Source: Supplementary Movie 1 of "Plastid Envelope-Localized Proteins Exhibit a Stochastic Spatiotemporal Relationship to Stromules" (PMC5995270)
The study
Plastids sporadically extend and retract thin stroma-filled tubules called stromules. The authors use stable transgenic Arabidopsis lines in which a fluorescent inner envelope-membrane transporter forms discrete patches, and use these patches as position markers on living plastids.

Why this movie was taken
It is a confocal time lapse of two chloroplasts, the basis for one figure panel. From the text, the line appears to be TPT1-mEosFP (a sugar-phosphate transporter fusion) in a tpFNR-EGFP background; the caption does not name it. Green: EGFP in the stroma. Red: photo-converted mEosFP on the inner envelope membrane. Blue (false colour): chlorophyll. Chloroplast bodies therefore look blue-green, and green and red overlap can look yellow-orange. The grey background is probably transmitted light. Single panel; scale bar 10 µm. Tissue, frame interval and total duration are not stated, and no clock is printed.

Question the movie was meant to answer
Where is the red label relative to the chloroplast bodies and their stromules, and does this change over time?

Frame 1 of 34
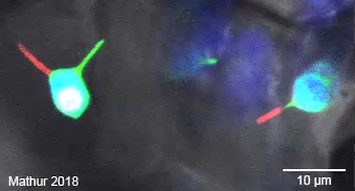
Each chloroplast is a stroma-filled body packed with chlorophyll-bearing thylakoids and bounded by two envelope membranes. The envelope can be drawn out into stromules, which in other work extend and retract along with cytoskeletal and ER activity. Here EGFP fills the stroma, while the mEosFP fusion, probably to the sugar-phosphate transporter TPT1, marks inner envelope. Because the fusion gathers in patches, it can show whether a stretch of membrane stays put, slides or is redistributed as the tubule changes.

Both in-focus chloroplasts already have stromules, with no chlorophyll signal in them, as expected if thylakoids stay in the body. One chloroplast carries two: mEosFP runs from base to tip along one about 7 µm long, while the other, roughly 6 µm, shows only stromal EGFP. So the fusion is not spread evenly over one continuous envelope. A broad saturated area on this body, nearly 4 µm across, where all three signals seem to overlap, is probably another patch. The second chloroplast tapers into a short EGFP-filled neck, beyond which mEosFP occupies a distal segment about 4.2 µm long. EGFP is barely evident there, perhaps because little stroma fits inside or the strong mEosFP masks it. Stroma may still continue to the tip: in a companion movie of this study, EGFP reappears beyond mEosFP segments. Dynamics cannot yet be judged.

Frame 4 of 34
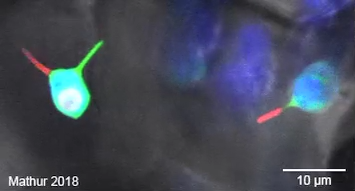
The stromules hold their overall arrangement while the sample as a whole seems to shift briefly in depth. On the second chloroplast, the mEosFP-marked distal segment keeps its length, position and sharp inner edge, with the EGFP-filled neck still separating it from the body. In the two latest frames the body's EGFP dims by about a third relative to chlorophyll. At the same moment the outer mEosFP tubule of the other chloroplast fades and the deeper chloroplasts' chlorophyll brightens. Changes arriving together in separate plastids fit a small shift of the focal plane into the tissue better than one body rolling by itself. The distal segment's steadiness therefore does not yet show that it is held independently of its body.

On the two-stromule chloroplast, the visible tip of the mEosFP tubule lies more than 1 µm closer to the body, but the loss comes in a single frame. No EGFP appears where mEosFP fades, and the EGFP-only partner barely changes. The tip has probably tilted out of focus rather than retracted, though retraction is not excluded. Redistribution of the transporter is not yet shown.

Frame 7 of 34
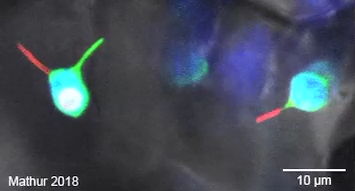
Both chloroplasts return to focus with their transporter layout unchanged. The second chloroplast's EGFP recovers progressively across the body while the outer mEosFP tubule of the other chloroplast reappears and the deeper chlorophyll dims again. That shared reversal supports a shift of focal plane over stromal protein turnover or true retraction, although the second body may also be rolling a little: its near margin bulges slightly toward the stromule, leaving a dim crescent on the far side that could be a deeper lobe or an overlapping plastid. The mEosFP segment stays about 4.2 µm long with a sharp inner edge, and the short EGFP neck still separates it from the body. The transporter domain therefore shows no sign of spreading toward the body, though what confines it remains unseen. A faint overlap of mEosFP with EGFP and chlorophyll comes into view on the body beside the stromule base, and may be a weak second patch.

On the other chloroplast, the mEosFP tubule is back to its full reach within one frame, which makes brief retraction and regrowth unlikely. Its partner stromule remains EGFP-only.

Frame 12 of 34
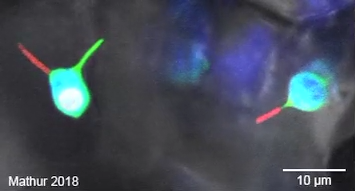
Both chloroplasts keep their stromules and the same mEosFP layout, so the transporter domains are stable over this interval even though the plastids are not completely still. The second chloroplast's body eases less than half a micrometre toward its stromule, and the chlorophyll-rich area inside it shifts, consistent with continued slight rolling or a change in depth. Its mEosFP segment does not move with it: the tip and sharp inner edge stay in place, so the EGFP neck takes up the small displacement by becoming slightly shorter. That supports the distal tubule being held independently of the body, though the holding structure is unseen.

On the two-stromule chloroplast, the mEosFP tubule keeps its full reach with only minor brightness changes, and its partner remains EGFP-only; no transporter visibly crosses between them. Deeper neighbouring chloroplasts change in EGFP and chlorophyll signal, probably by drifting through focus, so they say little about stroma or envelope behaviour.

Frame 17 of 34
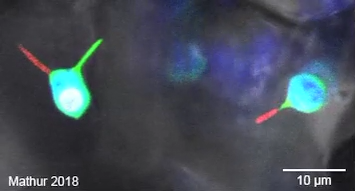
The distal stromule of the second chloroplast stays anchored at its tip, but its transporter domain is no longer completely fixed. Over several frames the inner edge of mEosFP recedes about 0.4 µm toward the tip, so the marked segment shortens slightly and the EGFP neck lengthens and broadens at its base. The body hardly moves, so body displacement alone does not explain this. The inner-envelope patch may be compacting, or unmarked membrane may be entering the neck as the tubule rearranges; a small tilt or bleaching of the patch's inner end could look similar. The boundary remains sharp, arguing against free spreading of the transporter.

On the other chloroplast, the mEosFP tubule dims somewhat but keeps its reach, and its EGFP-only partner gains no transporter. Among the deeper chloroplasts, the broad chlorophyll signal gradually separates into two areas, probably as overlapping plastids move apart or through focus rather than dividing.

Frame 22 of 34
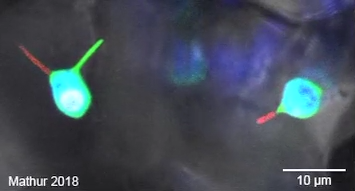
The second chloroplast's body now moves toward the tip of its stromule, so the tubule shortens from its base. The body travels about 1.2 µm, most clearly in the later frames, while the distal tip shifts only about 0.3 µm; again the tip seems held, and either pulling along the tubule or push on the body could produce this. The EGFP neck becomes shorter and wider, consistent with stroma and envelope being taken back into the body.

The mEosFP segment also shortens by roughly 0.7 µm, to about 3.0 µm, mainly from its inner end, yet no distinct transporter signal appears in the neck. Compaction of the patch, suggested earlier, remains possible: its signal starts the interval near saturation and bleaching may offset any gain, so failure to brighten does not count against it. The faint mEosFP overlap near the stromule base moves along with the body. On the body's far side, EGFP forms a small point, perhaps where a tether resists the movement or a new protrusion is starting.

The other chloroplast's mEosFP tubule dims by about a third and looks thinner without clearly losing reach, probably through bleaching or focus; its partner remains EGFP-only.

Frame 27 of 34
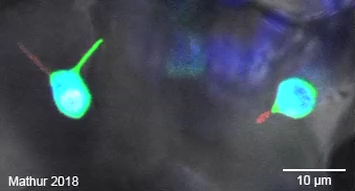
The second chloroplast keeps closing on the held tip of its stromule, and the shortening now falls mainly on the mEosFP-marked segment. The body advances steadily by about 0.9 µm while the tip barely moves, and the segment swings by roughly 10 degrees about that tip as the body changes bearing, as an anchored end would allow. The EGFP neck travels with the body at roughly constant length, becoming a broader cone, and the mEosFP segment drops from about 3.0 to 2.6 µm. The tubule is probably being reabsorbed at its base, yet no transporter visibly spreads into the neck or body: the neck's weak signal in the mEosFP channel falls rather than rises. The patch membrane may be compacting, or entering the neck too dilute to see against EGFP.

mEosFP fades in both labelled stromules and in the patch on the other body, although the two-stromule chloroplast stays still and its EGFP-only tubule holds its brightness. Bleaching now looks likely. The still tubule loses much more of its signal than the shortening patch, as compaction would predict, but the patch began near saturation, so this is weak evidence. The EGFP point on the moving body's far side has largely rounded off, so it was not the start of a lasting protrusion.

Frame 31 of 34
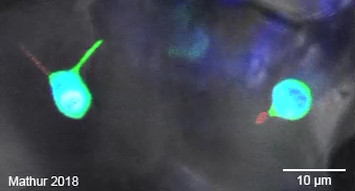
The second chloroplast continues to shorten its stromule, and the marked inner envelope now seems to shorten and widen rather than flow into the body. The body advances by about 0.7 µm while the tip stays put and the segment swings further around it, and the mEosFP segment drops from roughly 2.6 to 2.3 µm and looks plumper over several frames. A shorter, wider tubule could hold much the same membrane area, so the patch may be keeping its transporter as the tubule loses tension, without needing to become brighter. In a companion movie of this study, another mEosFP segment plainly broadens into a lobe as its stromule shortens, so the reading is plausible, but here the width change is close to the resolution limit. The EGFP neck persists as a small cone with no distinct mEosFP, while the body rounds up from a teardrop, as if pull along the tubule is easing.

The two-stromule chloroplast holds still: its faint mEosFP tubule can still be followed over most of its former reach, and its partner remains EGFP-only. So the shortening is specific to one plastid. One deeper chloroplast's chlorophyll signal fades away, probably as it leaves focus.

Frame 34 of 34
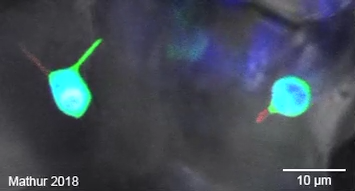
The second chloroplast stops shortening its stromule. Its body shifts about 0.3 µm relative to the other chloroplast, mostly sideways, and its near edge recedes from the held tip by only about 0.1 µm, too little to call re-extension. The mEosFP segment no longer shortens, measuring about 2.4 µm, and looks slimmer in the last two frames, while the EGFP neck remains a small cone without distinct mEosFP. Slight renewed tension could slim the same patch of inner envelope, but fading of a dim signal could also narrow it, so the wider tubule of the preceding frames remains tentative. An enlarging EGFP-poor area within the body, mainly in the last frame, suggests further slight rolling or a change in depth.

The other chloroplast also drifts by about 0.2 µm in the same direction and keeps both stromules, one bearing faint mEosFP and the other only EGFP. Across the movie, then, the transporter domain lost nearly half its length as its tubule shortened, but never visibly spread into the neck or the neighbouring stromule. What confines it remains unseen, and bleaching could hide dilute transporter.

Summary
Chloroplasts here extend stroma-filled stromules bounded by envelope, and the mEosFP transporter fusion (probably TPT1) marks only parts of the inner envelope. No clock is printed, so times are frame numbers. One chloroplast keeps two stromules in place throughout, one bearing mEosFP from base to tip and the other showing only EGFP. The second has one stromule, with an mEosFP distal segment joined to the body by an EGFP neck. Through about frame 12 this arrangement is nearly steady, apart from a brief depth change near frame 4 that affects several plastids together. From about frames 17 to 31 the body moves roughly 2.7 µm toward the tip, which stays nearly fixed, perhaps held by ER or cytoskeleton, and the segment swings around it. The stromule therefore shortens from its body side: the neck becomes a short cone, and the mEosFP segment drops from about 3.7 to 2.3 µm, having begun at 4.2 µm. Shortening stops after about frame 31. mEosFP fades in both plastids, probably by bleaching.

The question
The label lies mainly on stromules: along one of two on the first chloroplast, and on the distal part of the only stromule on the second, separated from the body by a neck with no distinct label (frame 1). The first body also has a broad saturated area, probably another patch, and the second a faint overlap near its stromule base (from frame 7). This placement persists to frame 34: mEosFP never visibly spreads into the neck or the partner stromule, and the neck's weak signal in that channel falls with bleaching. What changes is the segment's length, nearly halved, its angle and its distance from the approaching body (compare frames 7, 17, 27 and 31). The movie answers clearly for location and for shortening of one patch. It leaves the fate of the patch membrane open, because saturation, fading and EGFP could hide compaction or dilute transporter. It does not show what confines the patch.

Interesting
1. EGFP does not emerge in the mEosFP segments as they fade (frames 27 and 34), although the partner stromule stays EGFP-bright. This weakens masking by strong mEosFP; the labelled tubules may hold little stroma. In a companion movie of this study, EGFP reappears beyond labelled segments, and a segment that widens into a lobe still lacks it. Stacked or folded transporter-rich membrane filling the lumen is thus an alternative to simple constriction. Moderately sure of the exclusion, unsure of the cause. Separate channels, EGFP FRAP and electron microscopy would test this.

2. The stromule tip holds while the body travels and the segment pivots about it (frames 17-31), suggesting a tip anchor and pull along the tubule. In Nicotiana, actin gives stromules anchor points and chloroplasts move in the direction of their stromules (PMC5815851); ER contacts are another candidate (PMC10726010). Fairly sure of the geometry, unsure of the mechanism. Label ER and actin, sever the tubule by laser, or apply latrunculin.

3. The saturated area on the first body fades, mainly from about frame 22, alongside the stromule label, without visibly moving. The fainter overlap on the second body travels with it and also fades. Both may be mEosFP patches on bodies, so such patches may not be stromule-specific. Moderate confidence for the first, low for the second; unsaturated z-stacks and photobleaching of single patches would show their position and exchange.

